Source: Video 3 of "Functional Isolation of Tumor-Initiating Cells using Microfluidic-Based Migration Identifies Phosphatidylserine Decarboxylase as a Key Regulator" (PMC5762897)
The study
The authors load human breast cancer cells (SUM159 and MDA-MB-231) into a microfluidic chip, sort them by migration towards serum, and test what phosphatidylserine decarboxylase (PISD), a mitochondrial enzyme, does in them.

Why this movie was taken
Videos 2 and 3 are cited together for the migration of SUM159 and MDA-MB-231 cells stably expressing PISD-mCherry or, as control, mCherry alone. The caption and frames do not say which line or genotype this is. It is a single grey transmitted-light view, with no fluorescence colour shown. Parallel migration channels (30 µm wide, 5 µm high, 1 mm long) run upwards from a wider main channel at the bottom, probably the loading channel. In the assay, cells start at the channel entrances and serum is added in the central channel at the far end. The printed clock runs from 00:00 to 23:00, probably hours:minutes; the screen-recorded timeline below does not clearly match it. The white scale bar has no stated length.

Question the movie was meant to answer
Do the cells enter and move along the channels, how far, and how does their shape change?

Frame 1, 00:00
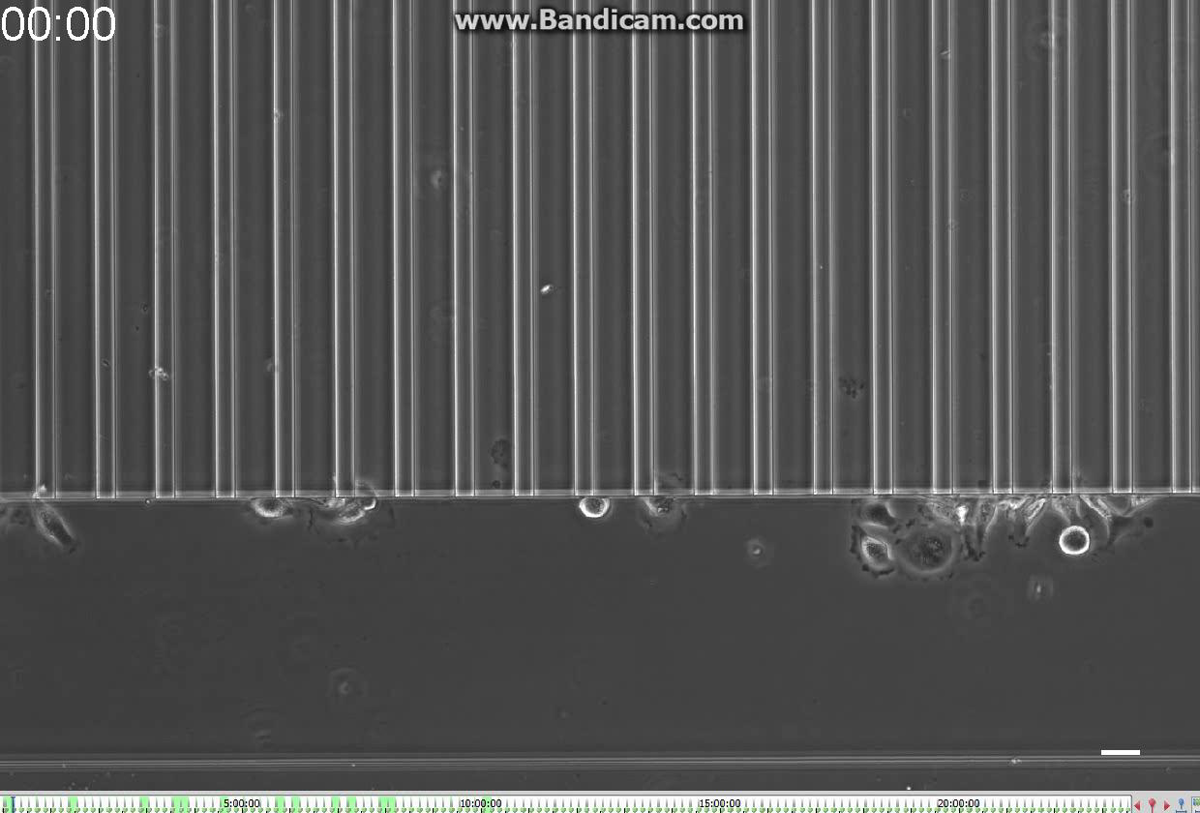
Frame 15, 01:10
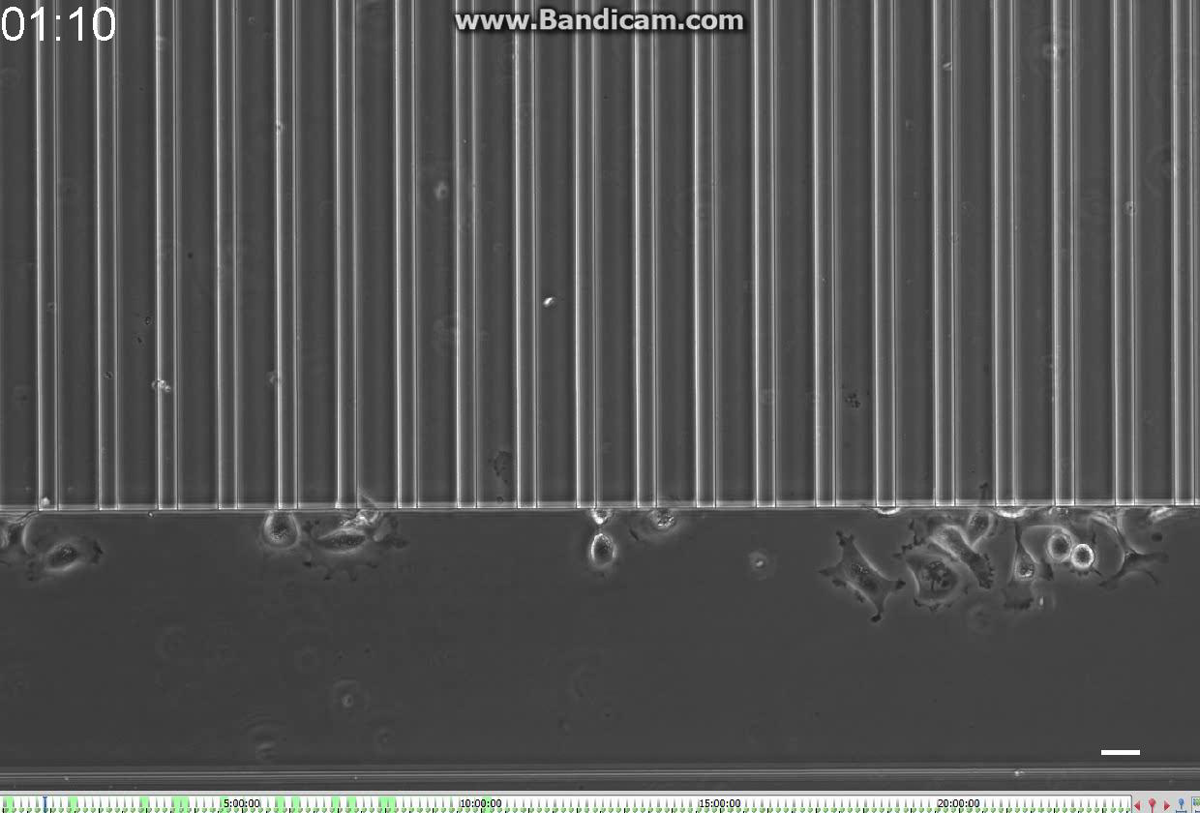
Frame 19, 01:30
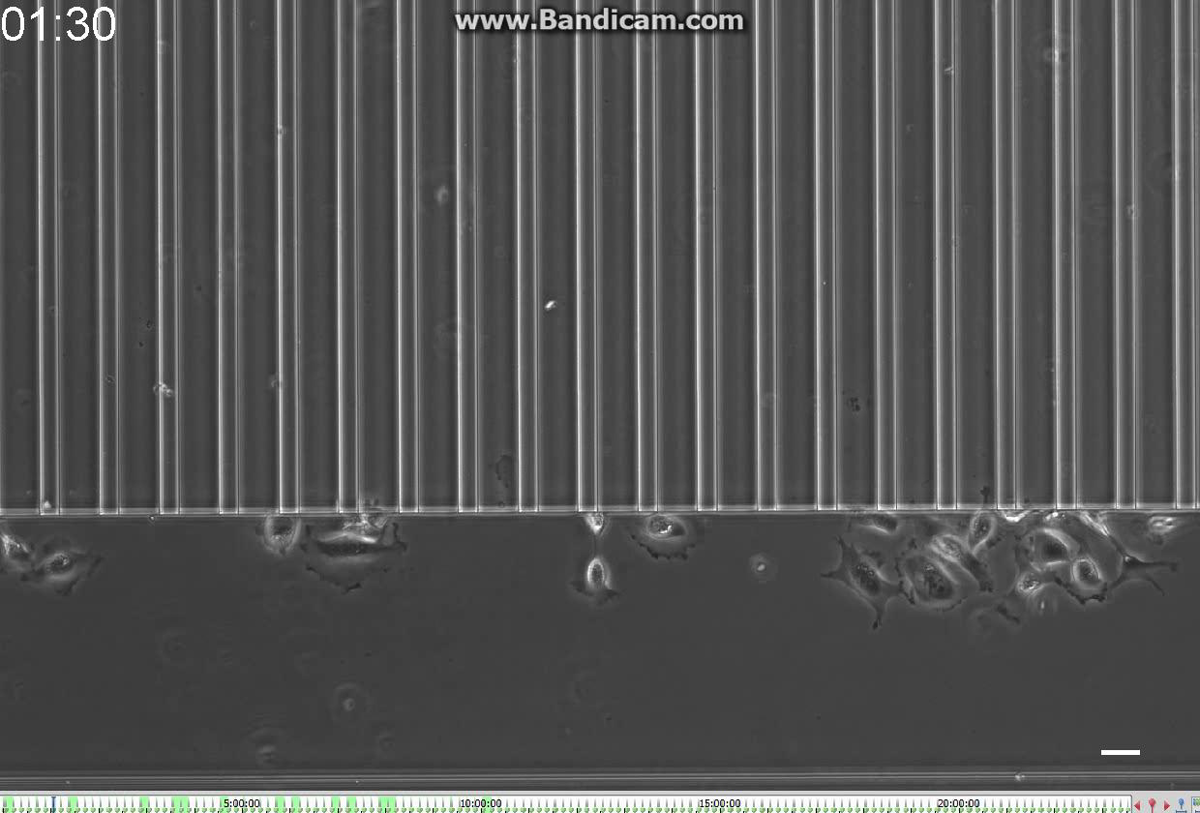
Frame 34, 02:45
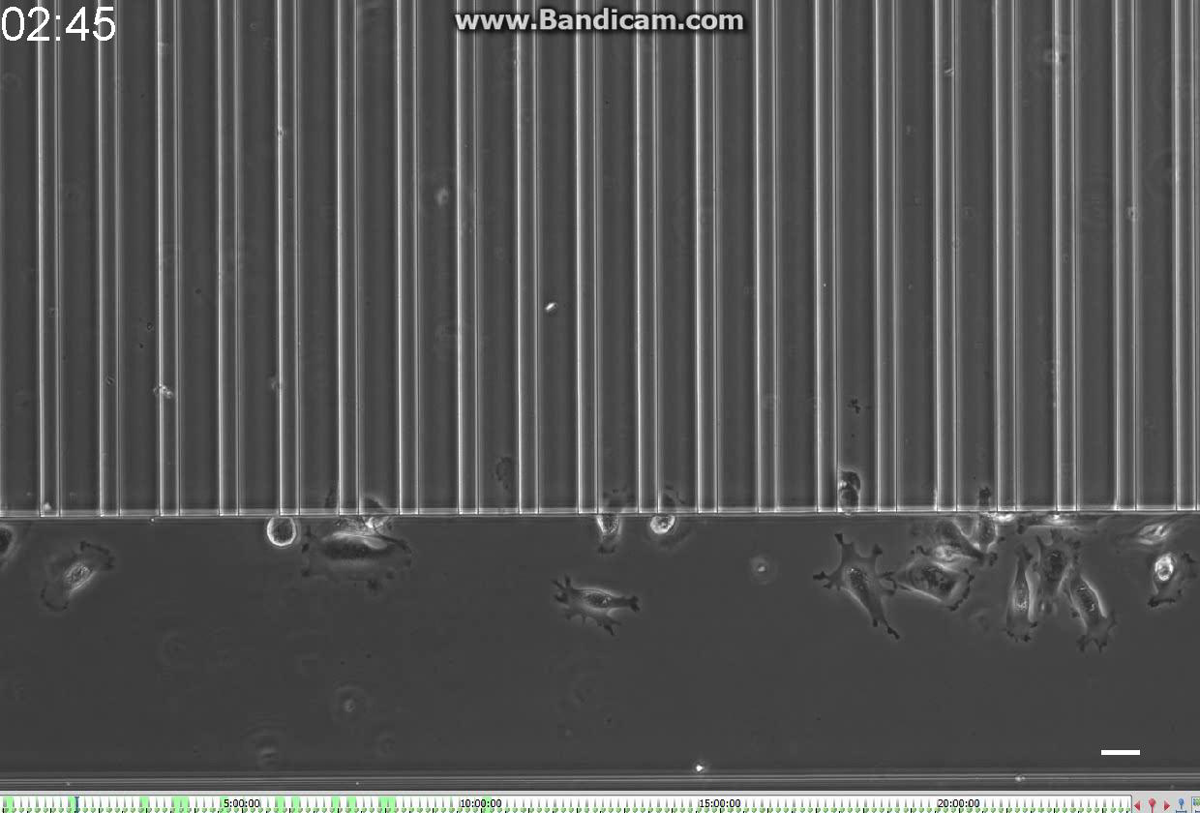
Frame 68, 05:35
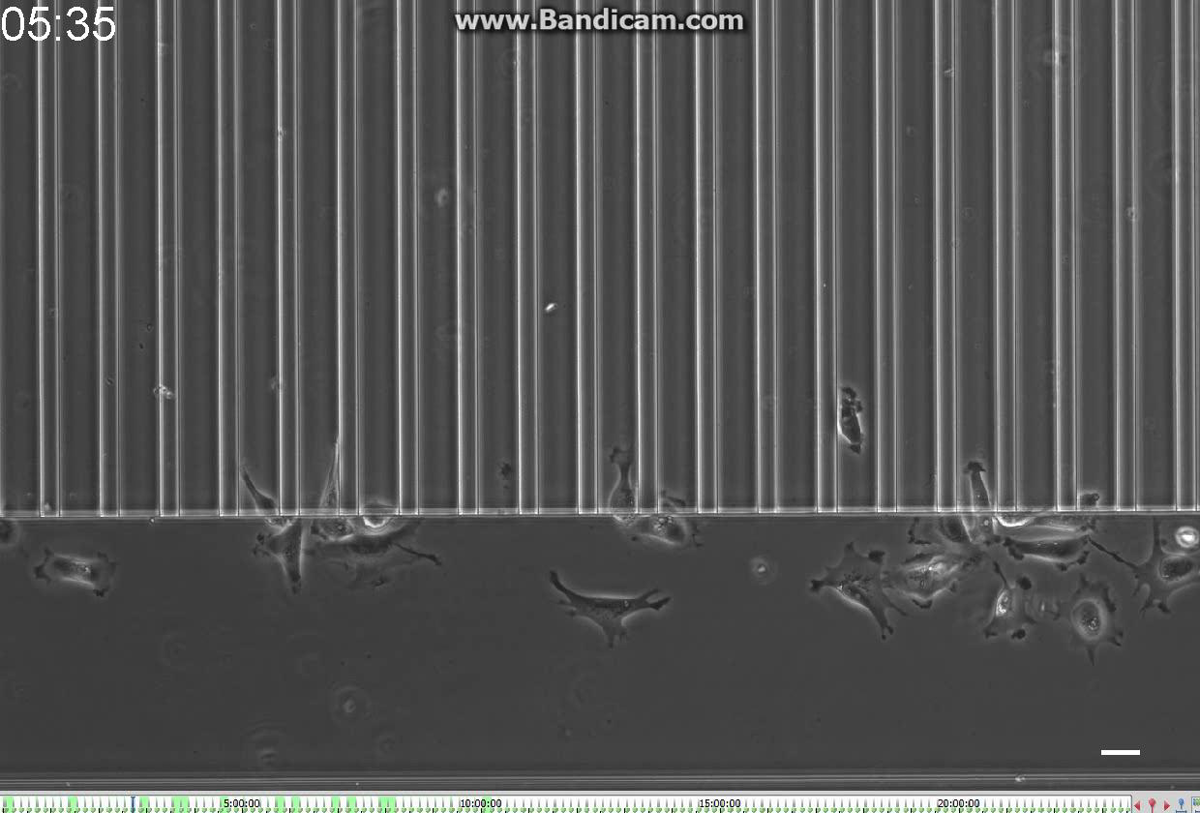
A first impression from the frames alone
The first leader reaches a pre-existing dark granular patch, the patch is no longer seen, and the cell then hovers near that height. Seen: from frame 1 to about frame 56 a small dark granular patch lies in this channel roughly 90 µm above the mouth, ahead of any cell. The leader's front reaches that height at about 05:15 (frame 64). From 05:35 the patch is no longer separately visible. The leader's body then stays roughly 90 to 130 µm up for the remaining 17 printed hours, having climbed steadily before. A similar dark patch in an empty channel near the centre remains in place, so such patches do not simply fade. Inference: the patch could be cell residue, serum aggregate or a local adhesive deposit that the cell picked up, engulfed or gripped, and this may have reset its polarity or held it. It would give a local cause for a stall otherwise attributed to weak polarity. Caveats: the patch already looks smaller by 01:10, the cell climbs past the height at times, and this is one cell.

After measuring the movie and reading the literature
Cell clears a debris clump, later turns back
One cancer cell crawling up a narrow channel removed a small dark clump in its way without slowing, and a neighbour in a channel with no such clump turned back by a similar amount, so the clump is not needed to explain the later stall.

What cannot be settled comes first: one cell met one clump, images are about 25 printed minutes apart, and grey transmitted light cannot show what the clump was or whether it was swallowed, stuck to the cell or dislodged.

The clump is real. After correcting stage movement it sits about 105 px (76 µm) above the mouth. It was already changing: dark area fell from 142 to 75 px and scattered dots gathered into a core before contact. The central clump also contracts, abruptly at frames 39-45, and then persists. Both look like cell residue; that is inference.

The leader removes the core. Its edge is beside it at frames 58-62, over it at 63, still shows a dark lobe there at 68, and leaves nothing behind by 84. When the cell later sits higher, the site is bare in nine of nine images. It is not merely hidden.

The clump as cause of the stall is not supported. Steps dipped to 9 and 7 px around contact, then recovered to 23 and 17; the first reversal came about five images later. The cell then wandered between 105 and 157 px, not at one height. Of the three other Video 3 cells that passed 60 px, none had a comparable clump ahead. All three paused for at least nine images, and one retreated 55 px against the leader's 45.

Evidence against ordinary wandering must be stated. Strong retreat without a clump is only one of three, and that cell kept a tail towards the mouth. The leader's 22-image plateau is the longest in this movie, matched by two of 14 channels in Video 2, one of them a cell parked on a bright object. The tracker finds no large retreat in Video 2, though it misses one visible in the kymograph. Three Video 2 cells passed objects without stopping or removing them; one stopped beside another. These objects look different and are weak controls. I therefore put ordinary wandering at about 80%.

Time is uncertain too: 60 distinct images, with a screen timeline suggesting about 10 h, not 23.

The paper plots migration distance only (Figs 1, 4, S5), and I found no mention of clumps or uptake. The nearest opened result is MDA-MB-231 cells clearing gold particles in phagokinetic tracks; removal depends on attachment, tumour cells take up deposits, and cells turn back in microchannels. What remains new is only the setting, in a single cell.

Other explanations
1) Clump holds the leader or resets its polarity (reader's). For: overlap with its height in 75% of later images; long plateau (22 images); brief dip in step size at contact; 2 Video 2 cells stopped on or beside objects. Against: nothing left at the site to grip; cell rose about 50 px past it; pace recovered for two images; reversal about 5 images late; a clump-free neighbour retreated as far. A delayed effect of ingested material is not excluded. About 13%.
2) Clump hidden under the cell. Against: site bare in 9 of 9 images. Below 3%.
3) Clump dissolved or floated off independently. For: 47% area loss and satellite loss before contact; a speck drifted f31-45. Against: core stable at 72-83 px f29-55 and visible beside the front at f58-62; central clump persists. About 7%.
4) Drift or focus. May contribute to the shrinkage before f15; cannot give the later loss. Below 3%.
5) Genotype lowers persistence: Fig. 4a and S5 show shorter distances with PISD, but this movie's genotype is unstated. Not testable; compatible with the best explanation.
6) Stall from reaching physical tether: neighbour x=598 has a tail towards the mouth; none seen on the leader.

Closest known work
Nearest: PMC6834317 (opened, passages): MDA-MB-231 cells clear colloidal gold from their path (phagokinetic-track assay). Same: migrating breast cancer cells remove small material ahead. Differs: open 2D surface, gold. Left as new: only the setting (a natural clump in a confined channel, n = 1).
PMC2195451 (opened, passages): bead version; removal depends on attachment to the surface. 
PMC7190671 (opened, passages): HT1080 cells protrude over, follow and endocytose exosome deposits. Differs: deposits guide cells, much smaller.
PMC3112217 (opened, passages): cells, including MDA-MB-231, repolarize in microchannels; allows for random repolarization. Differs: tapered channels.
PMC8257581, PMC9023195 (not opened; abstracts): self-deposited memory; migrasomes taken up by surrounding cells.

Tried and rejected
Looked for the clump behind the cell: absent. Looked for recognisable granules inside: the cell is granular throughout, uptake undecidable. Slowing at contact: a two-step dip, then recovery. Other channels: kymographs and farthest-blob tracking with retreat and plateau counts plus a clump scan. The tracker misses small cells and some cells at the field edge: it returned no retreat for Video 2 x=1120-1163, whose kymograph shows one, so retreat counts in Video 2 (0 of 14 above 17 px by the tracker) are a lower bound and, as measured, speak against frequent strong reversal there. Video 2 object encounters: passed at x=582, 641, 881; parked on at x=342; stopped beside at x=462. These last two leave open that some fixed objects impede cells.

